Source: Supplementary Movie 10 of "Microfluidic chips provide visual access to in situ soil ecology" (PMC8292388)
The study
The authors put transparent silicone-and-glass chips with microscopic channels, about 7 µm high, in contact with natural soil, in the field or in the laboratory, and watch what enters and what happens in the artificial pore space.

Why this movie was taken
It belongs to the time-resolved laboratory experiment (Expt. 2), in which 5 g of lawn soil was placed at the open side of chips filled with air, water or malt medium. The frame label says "Water", so this chip was filled with deionized water; the supplement's list numbers the air-filled movie as 10, but the label and the main text's numbering fit water. It is a sequence of bright-field images of one diamond-shaped widening, 140 µm wide, in a channel, with no stain or fluorescent marker. Organisms come from the soil and are not identified to species. The soil was moistened weekly. The printed clock runs from 6 h to 34 d; images are separate time points. The black scale bar has no stated length.

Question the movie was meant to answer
What, if anything, is present in a water-filled pore at different times after contact with soil, and does it change?

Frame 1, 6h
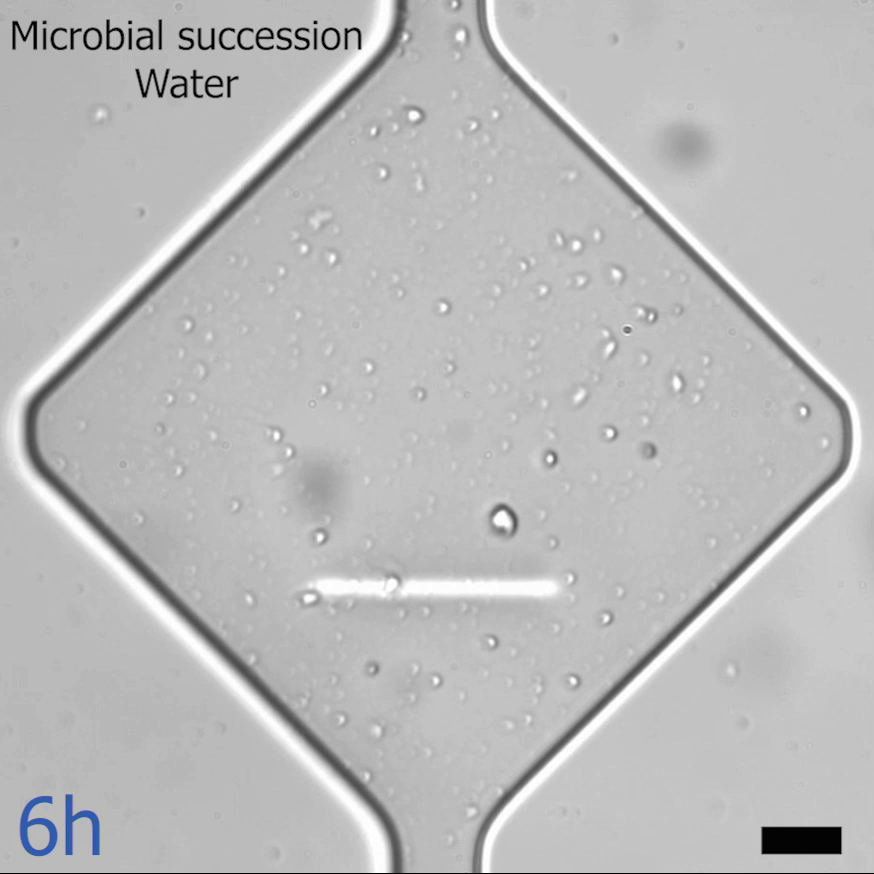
This pore imitates a water-filled gap between soil grains: a widening 140 µm across and only about 7 µm high, joined to its neighbours by narrow necks and ultimately to lawn soil at the chip's open side. Continuous water gives swimming bacteria and protists a route inward and lets dissolved soil nutrients diffuse in, while fungi can enter by extending hyphae. Because deionized water carries almost no food, bacteria here would have to live on what arrives from the soil, and grazing protists on the bacteria. The experiment asks who arrives, whether they multiply, and whether the community changes over 34 days.

At 6 h the pore holds no recognizable hypha, protist or animal. Scattered, mostly rounded bodies, about 1–3 µm across with one nearer 4–5 µm, lie singly or in small groups, without chains, colonies or a biofilm. Some may be early bacteria or spores, but unstained mineral and organic fines, or deposits on the chip surfaces, would look similar, and a single still cannot show swimming or division. Passive diffusion would carry a micrometre-sized particle only about a tenth of a millimetre in 6 h, so any soil particles from farther away probably came with flow or by swimming. The straight bar is probably moulded into the chip. This is the baseline: particles present, colonization unproven.

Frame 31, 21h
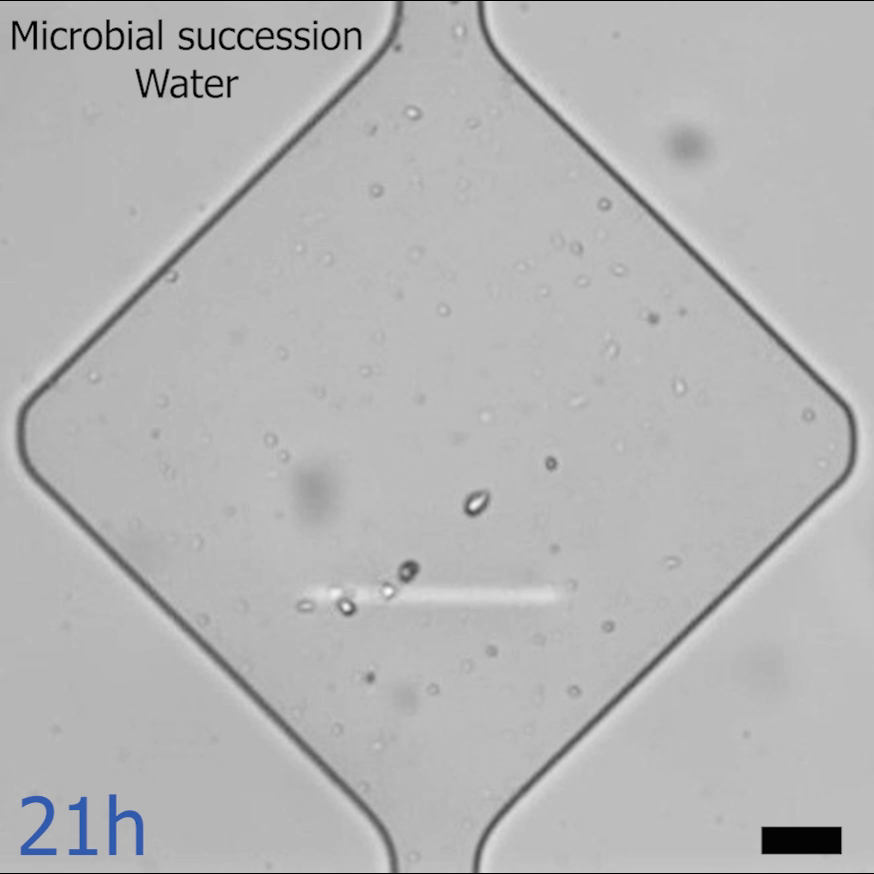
Over these 15 hours the pore both gains and loses a few soil-derived cells or grains, with no visible bacterial bloom. Most of the well-contrasted small bodies keep the same arrangement, including the pair left of centre and several around the upper neck. Freely suspended particles would have wandered many micrometres by Brownian motion alone, so these are stuck to a chip surface. None has become a microcolony, which makes inert deposits, or attached cells that are not growing, more likely.

The focus has changed too, so the loss of the faintest bodies is not evidence of grazing or death. A handful of bodies that were as distinct at 6 h as those that stayed have nevertheless gone, among them one between the left end of the bar and the centre and three in the right half. They were probably held loosely and left with flow, or swam.

Near the bar the largest 6 h body is no longer in its place, and three bodies of about 3–5 µm, one teardrop-shaped, lie nearby. The teardrop could be that body displaced by about 5 µm. Small flagellates, yeasts, spores or mineral grains would all fit, and stills showing no resolved flagella cannot separate swimming from drift. Still no hypha is present.

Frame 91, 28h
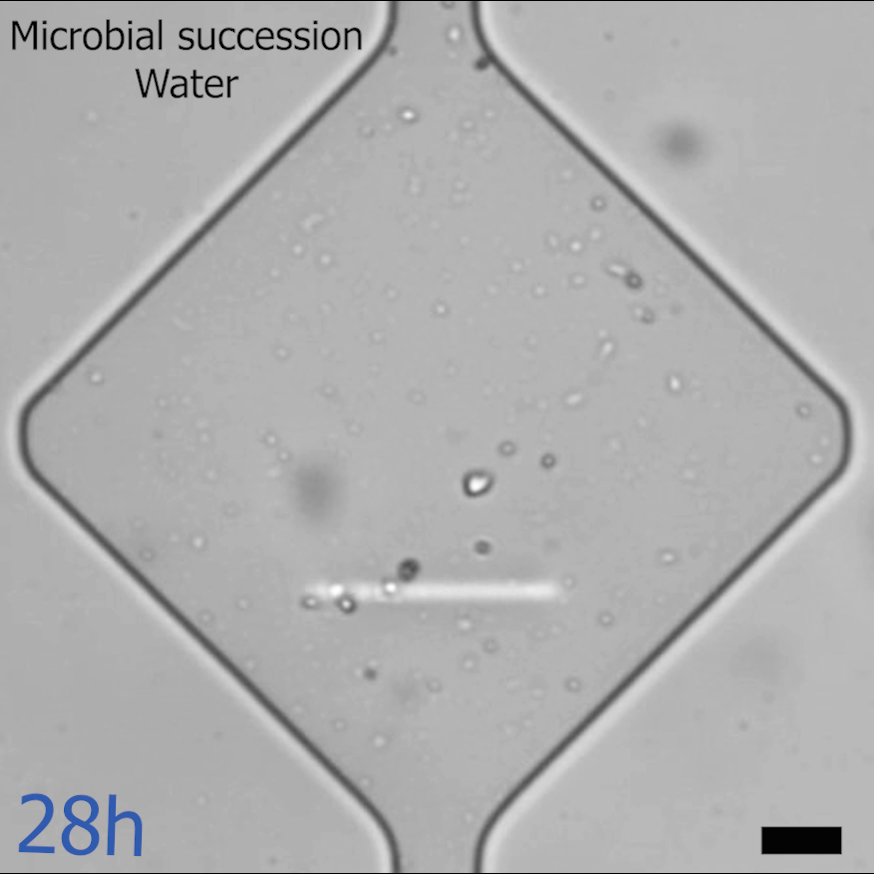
The pore keeps gaining single bodies from outside, still without visible bacterial multiplication. By 24 h a roughly 2–3 µm body has settled nearly 10 µm from the former teardrop. It holds the same spot at 28 h, as do most of the other bodies seen at 24 h, so it has probably stuck to a surface. By 28 h similar bodies have appeared between the teardrop and the bar, near the upper right wall and at the mouth of the upper neck. Their separate positions fit arrival by flow, drift or swimming better than growth of one local colony. They could be cells, spores or mineral fines.

The teardrop is the best candidate for something alive: it looks rounder by 24 h and by 28 h has shifted about 2–3 µm, while bodies around it stayed put. A small flagellate or amoeba could do this, but so could a loosely held grain turning, and focus also changed. The older attached bodies form no microcolonies, consistent with scarce food, and no hypha has arrived.

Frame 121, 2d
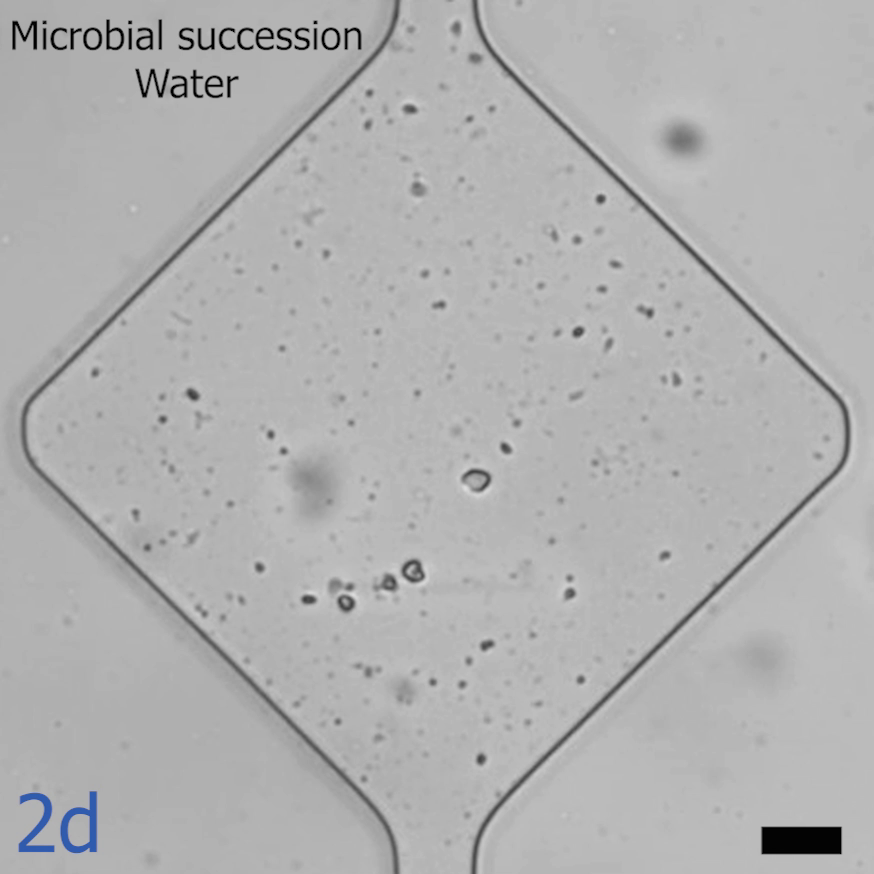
The pore seems to exchange a few cells or grains with the rest of the chip rather than fill with growing bacteria. The apparent surge in small bodies is mostly sharper focus: many, including the pair left of centre, keep their earlier places and have not become microcolonies. A few arrivals look real, such as oval bodies of about 2 µm in the left corner and near the lower neck, where nothing was visible at 28 h. Their size fits large bacteria, spores or mineral fines.

Departures are now visible too. The bodies seen at 28 h between the teardrop and the bar, and beside the upper right wall, are gone, so they were mobile or loosely held; swimming, flow or, less likely, grazing could have removed them. The former teardrop has not moved measurably relative to its attached neighbours, which weakens my suggestion that it is alive; a grain or resting cell fits as well. No hypha has entered.

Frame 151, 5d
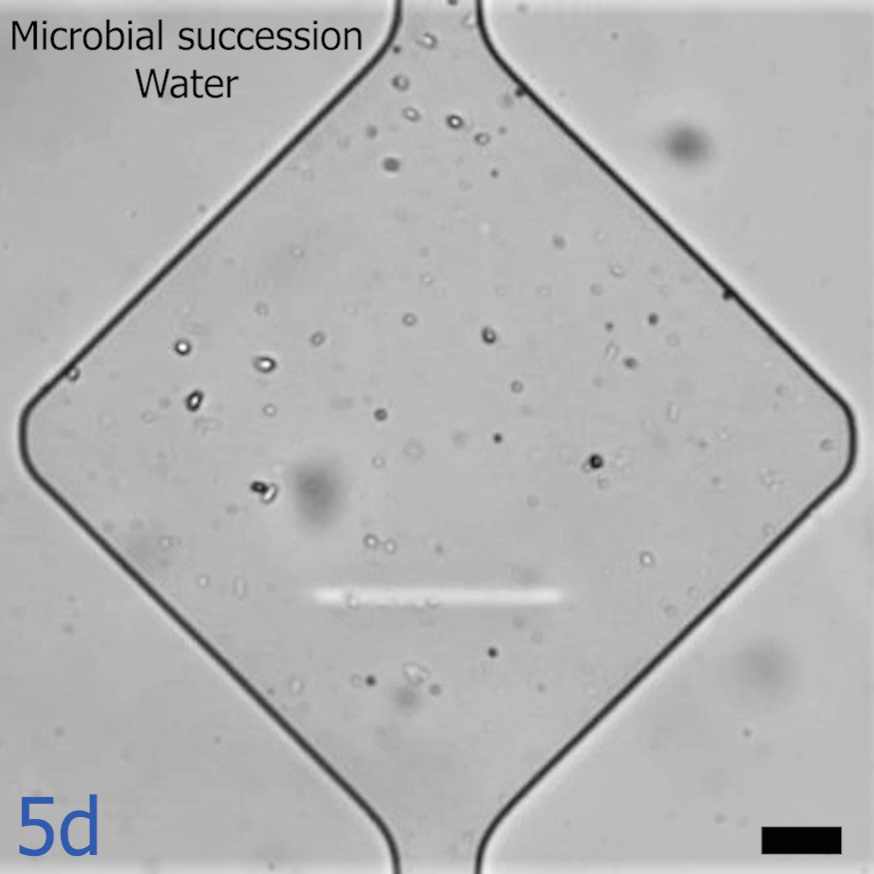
Over these three days the pore exchanges much of its contents instead of building up a community. The five largest bodies near the bar and centre, including the former teardrop, have gone, and bodies of 3–5 µm should remain detectable in a 7 µm deep channel even after the focus change. New bodies, mostly 2–3 µm, lie around the upper neck, in the left half and against the upper walls, probably soil-derived cells, spores or fines. A few older bodies keep their places, including one near the left corner and several above the lower neck, so the removal was selective.

Flow that dislodges weakly held bodies, perhaps driven by evaporation or wetting, would explain this; swimming or grazing could also contribute, but no grazer is visible. Several bodies now sit in pairs, compatible with division or chance contact. The pair left of centre also seems lost, so attachment may have been temporary. There is still no biofilm or hypha.

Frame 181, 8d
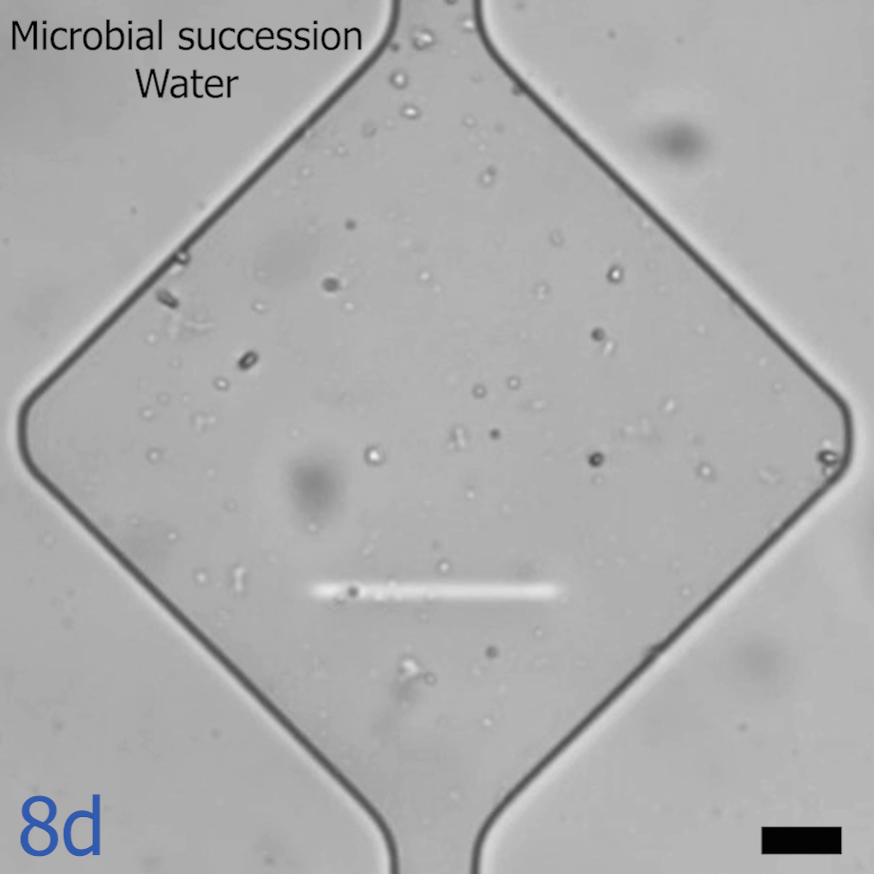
The pore is still turning over its contents rather than building up a community. Most of the larger bodies in its left half at 5 d have gone, including the two-part body left of centre and the pair above the bar, so neither possible dividing pair founded a colony. New bodies of about 2–4 µm include two elongated ones near the upper left wall and a cluster of two or three in the right corner. That corner lies off the direct path between the necks, so slack water probably favours settling there, though attached cells dividing locally would look the same.

Other bodies have held on, including the dark one right of centre and three in the upper neck, where any flow would be fastest. This suggests that differences in adhesion, not flow alone, decide what stays; selective grazing remains possible, but no grazer is recognizable. The elongated bodies could be large bacteria, yeasts, spores or mineral fines. There is still no biofilm or hypha after eight days.

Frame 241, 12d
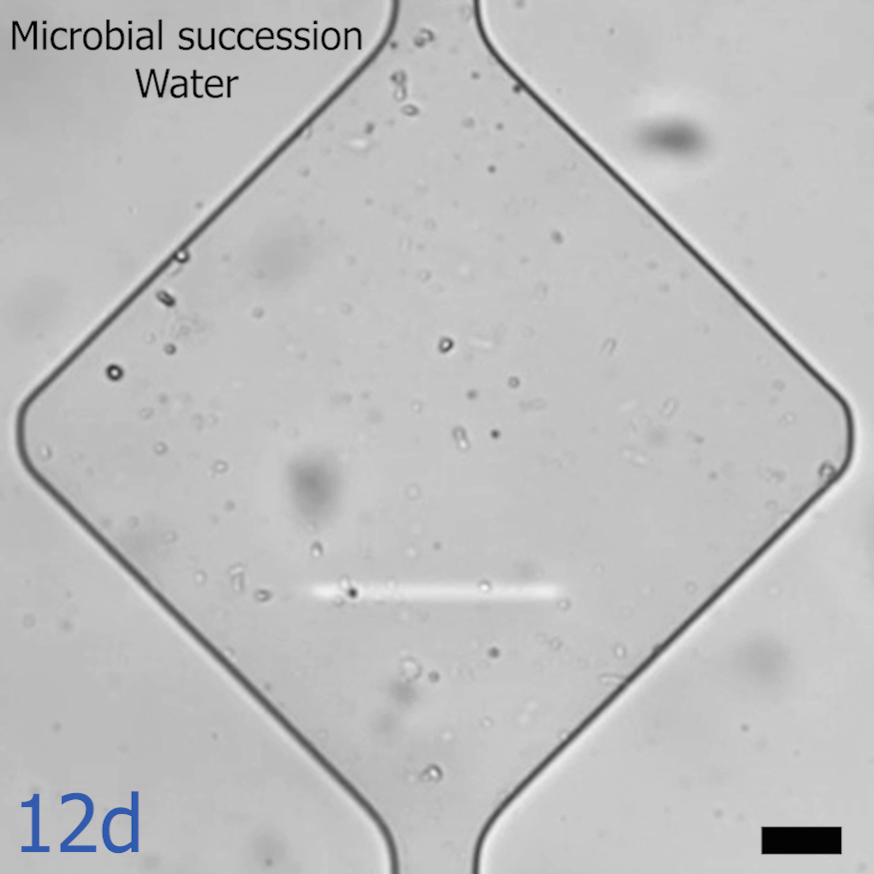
The pore still exchanges loosely held bodies while keeping a firmly attached population. Most removal happened by day 9: the dark body right of centre, the elongated one farther from the upper left wall and most of the right-corner cluster disappeared. My slack-water idea for that corner therefore has little support, and no growing colony formed there. Arrivals include a body near the centre that stayed put from day 9 to 12, and a round one of about 3 µm near the left corner. A pale, elongated 7 µm body near the upper left wall at day 9 was gone by day 12; a visiting protist would fit, but so would drifting debris.

Several faint bodies that kept their places now show rod outlines 2–4 µm long, probably attached bacteria, though sharper focus helps reveal them. One extra body beside those in the upper neck could be a daughter cell or an arrival. Nothing shows sustained multiplication, biofilm or hyphae, consistent with scarce food or losses balancing any growth.

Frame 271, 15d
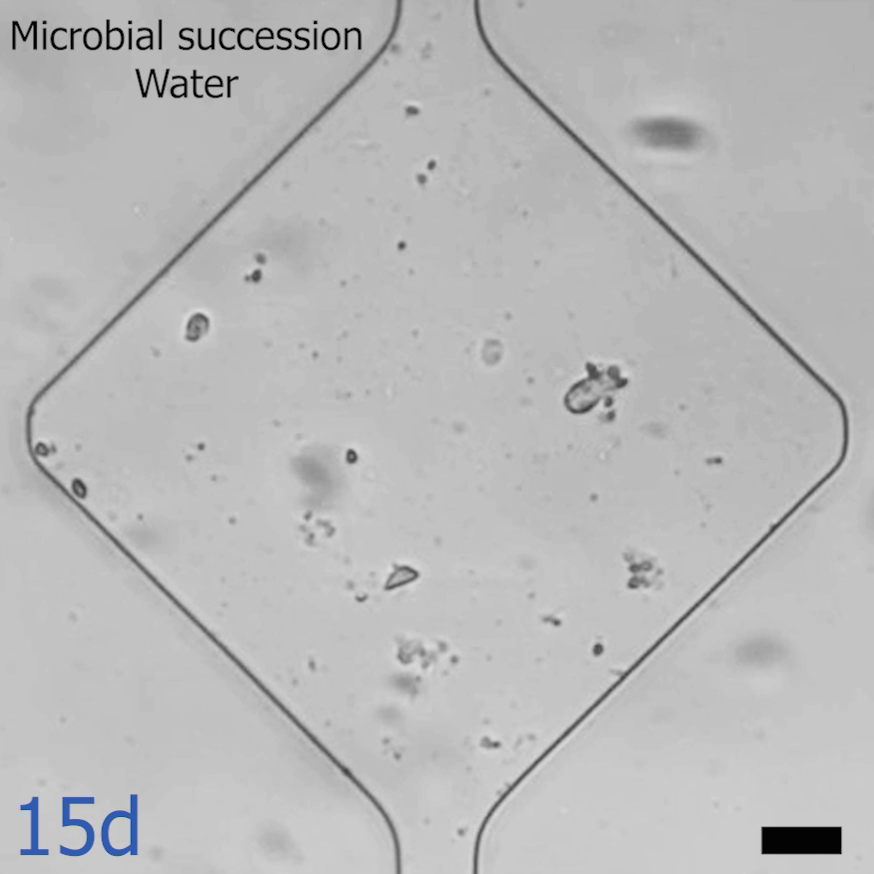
Between days 12 and 15 the pore is largely restocked, and cell-sized aggregates appear for the first time. The bodies near the centre and beside the upper left wall have gone, as have several small ones that had kept their places since 6 h. The focus is now about as sharp as on day 2, when those were plain, so the loss is real. My "firmly attached population" was less permanent than I claimed, but not wholly: one body just below the upper neck, there since 6 h, still holds, either stuck very firmly or a flaw in the chip surface. A flow pulse, perhaps from weekly moistening, could flush old material out and bring new material in.

The best candidate for a protist so far lies right of centre: a smooth oval about 8 µm long with a textured interior and smaller bodies clumped at one end. It could be a flagellate, amoeba or cyst among bacteria or debris, but no flagellum or feeding is visible. A paler textured oval of about 4–5 µm, just above centre, could be a smaller protist or cyst. Loose clusters 6–11 µm across in the lower half could be microcolonies or flocs carried in. The one above the lower neck lies where a pale 4 µm body had sat since day 5, so it may have grown or caught there; without stages in between, growth is unproven. The angular body lying at the bar is probably mineral. No hypha has entered.

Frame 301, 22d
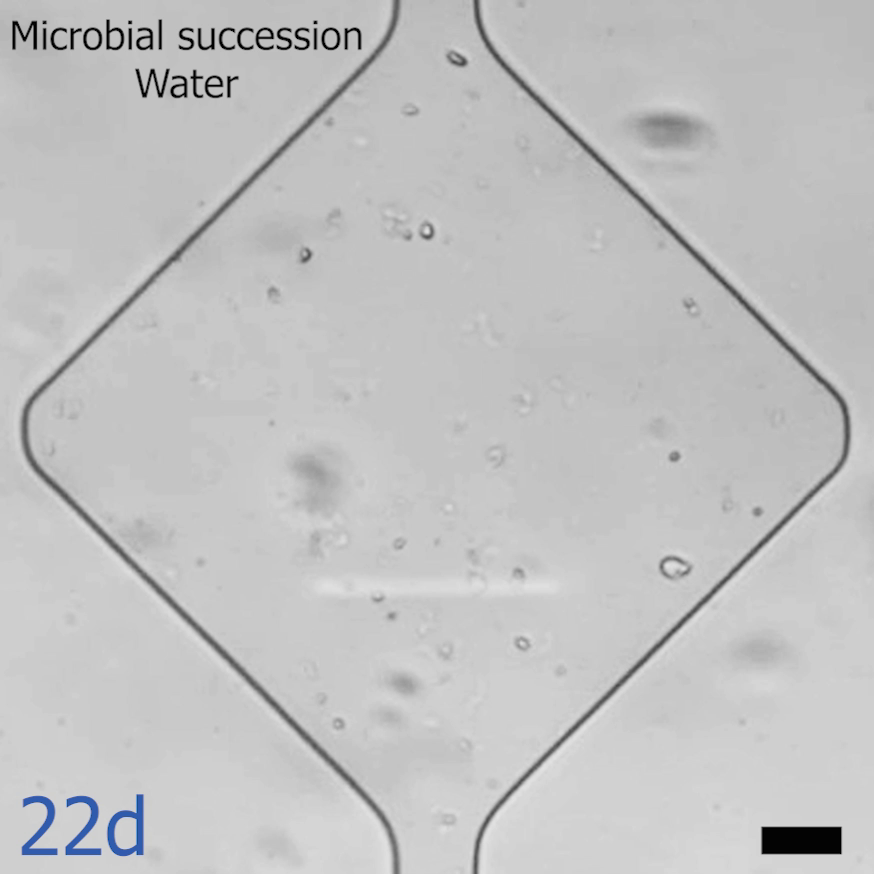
Between days 15 and 22 the pore turns over again, and most of the aggregates fail to found a lasting community. The candidate protist, the dense cluster near the lower right wall and the cluster above the lower neck have gone; at most, faint remnants of the left-hand cluster remain. This favours loose flocs over established microcolonies, although dispersing or grazed colonies would also fit. The angular, probably mineral body has left too, and a grain cannot swim, so flow probably did some of the clearing. At least one moistening should fall within this week. The body below the upper neck is still in its place.

What now occupies the pore is a new scatter of single bodies, mostly 2–3 µm, together with several faint, loose clumps about 4–6 µm across: in the left corner, along the upper left wall, two in the upper middle and two near or right of centre. They could be young microcolonies of attached cells or small flocs that have settled, and they are too faint here to resolve individual cells. The largest arrival, beside the lower right wall, is a notched, clear-centred body of about 5 µm. A protist, cyst, empty shell or grain would fit, and nothing links it to the earlier oval. No hypha or continuous biofilm is visible after three weeks.

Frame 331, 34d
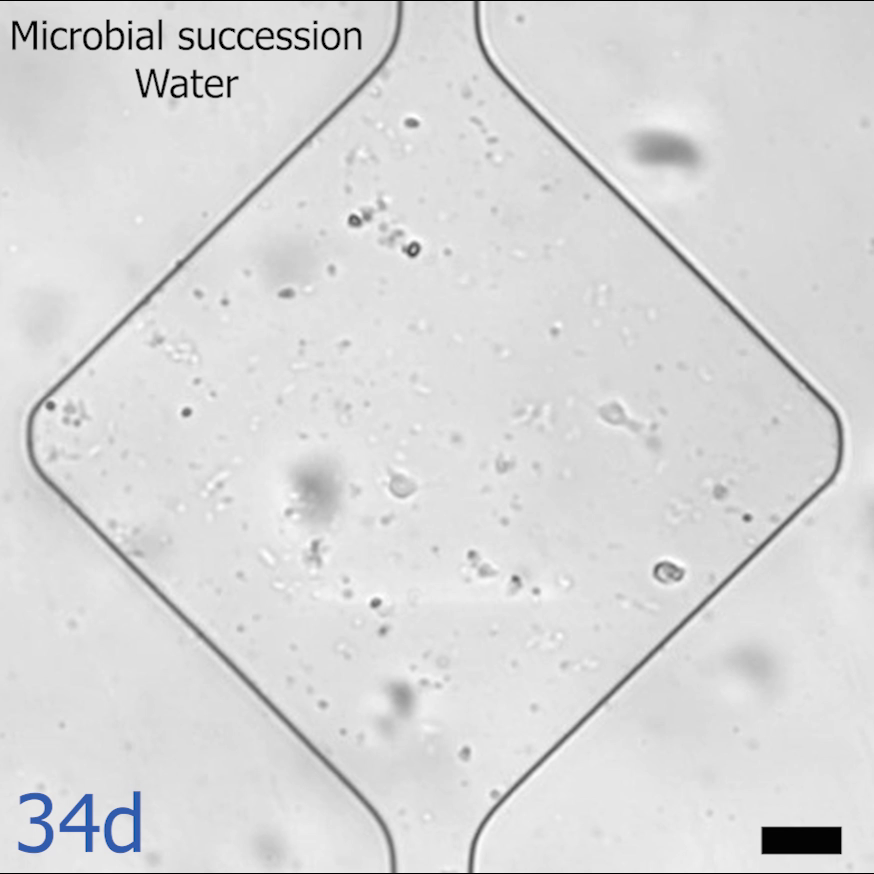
Between days 22 and 34 the pore gains its first convincing bacterial population. Pale rods about 2–3.5 µm long now lie side by side in loose patches left of centre, beside the upper left wall and below the bar. They look like the rods that form patches in the malt-filled chip of the same experiment. Sharper focus explains part of the apparent increase over day 22, and the total number of bodies is no higher than in the equally sharp view on day 2; what is new is their rod shape and grouping. Several loose clumps of day 22, in the left corner, the upper middle and right of centre, are still in the same places and now resolve into small bodies. Attachment followed by slow division on nutrients from the soil would explain this; arrival and settlement could contribute.

Two smooth, pale bodies of about 5 µm are new: a rounded one with a small point left of centre, and a pear-shaped one right of centre with a tail-like extension about 4 µm long. They are the strongest protist candidates yet, perhaps flagellates or amoebae drawn by bacterial prey, though neither motion nor feeding is visible.

Turnover is now only partial. The ring-like body that lay in the upper neck on day 22 has gone, but the one just below the neck is still there, and the notched body has stayed beside the lower right wall for 12 days, making a cyst, shell or grain likelier than an active protist. No hypha or continuous biofilm is visible by day 34.

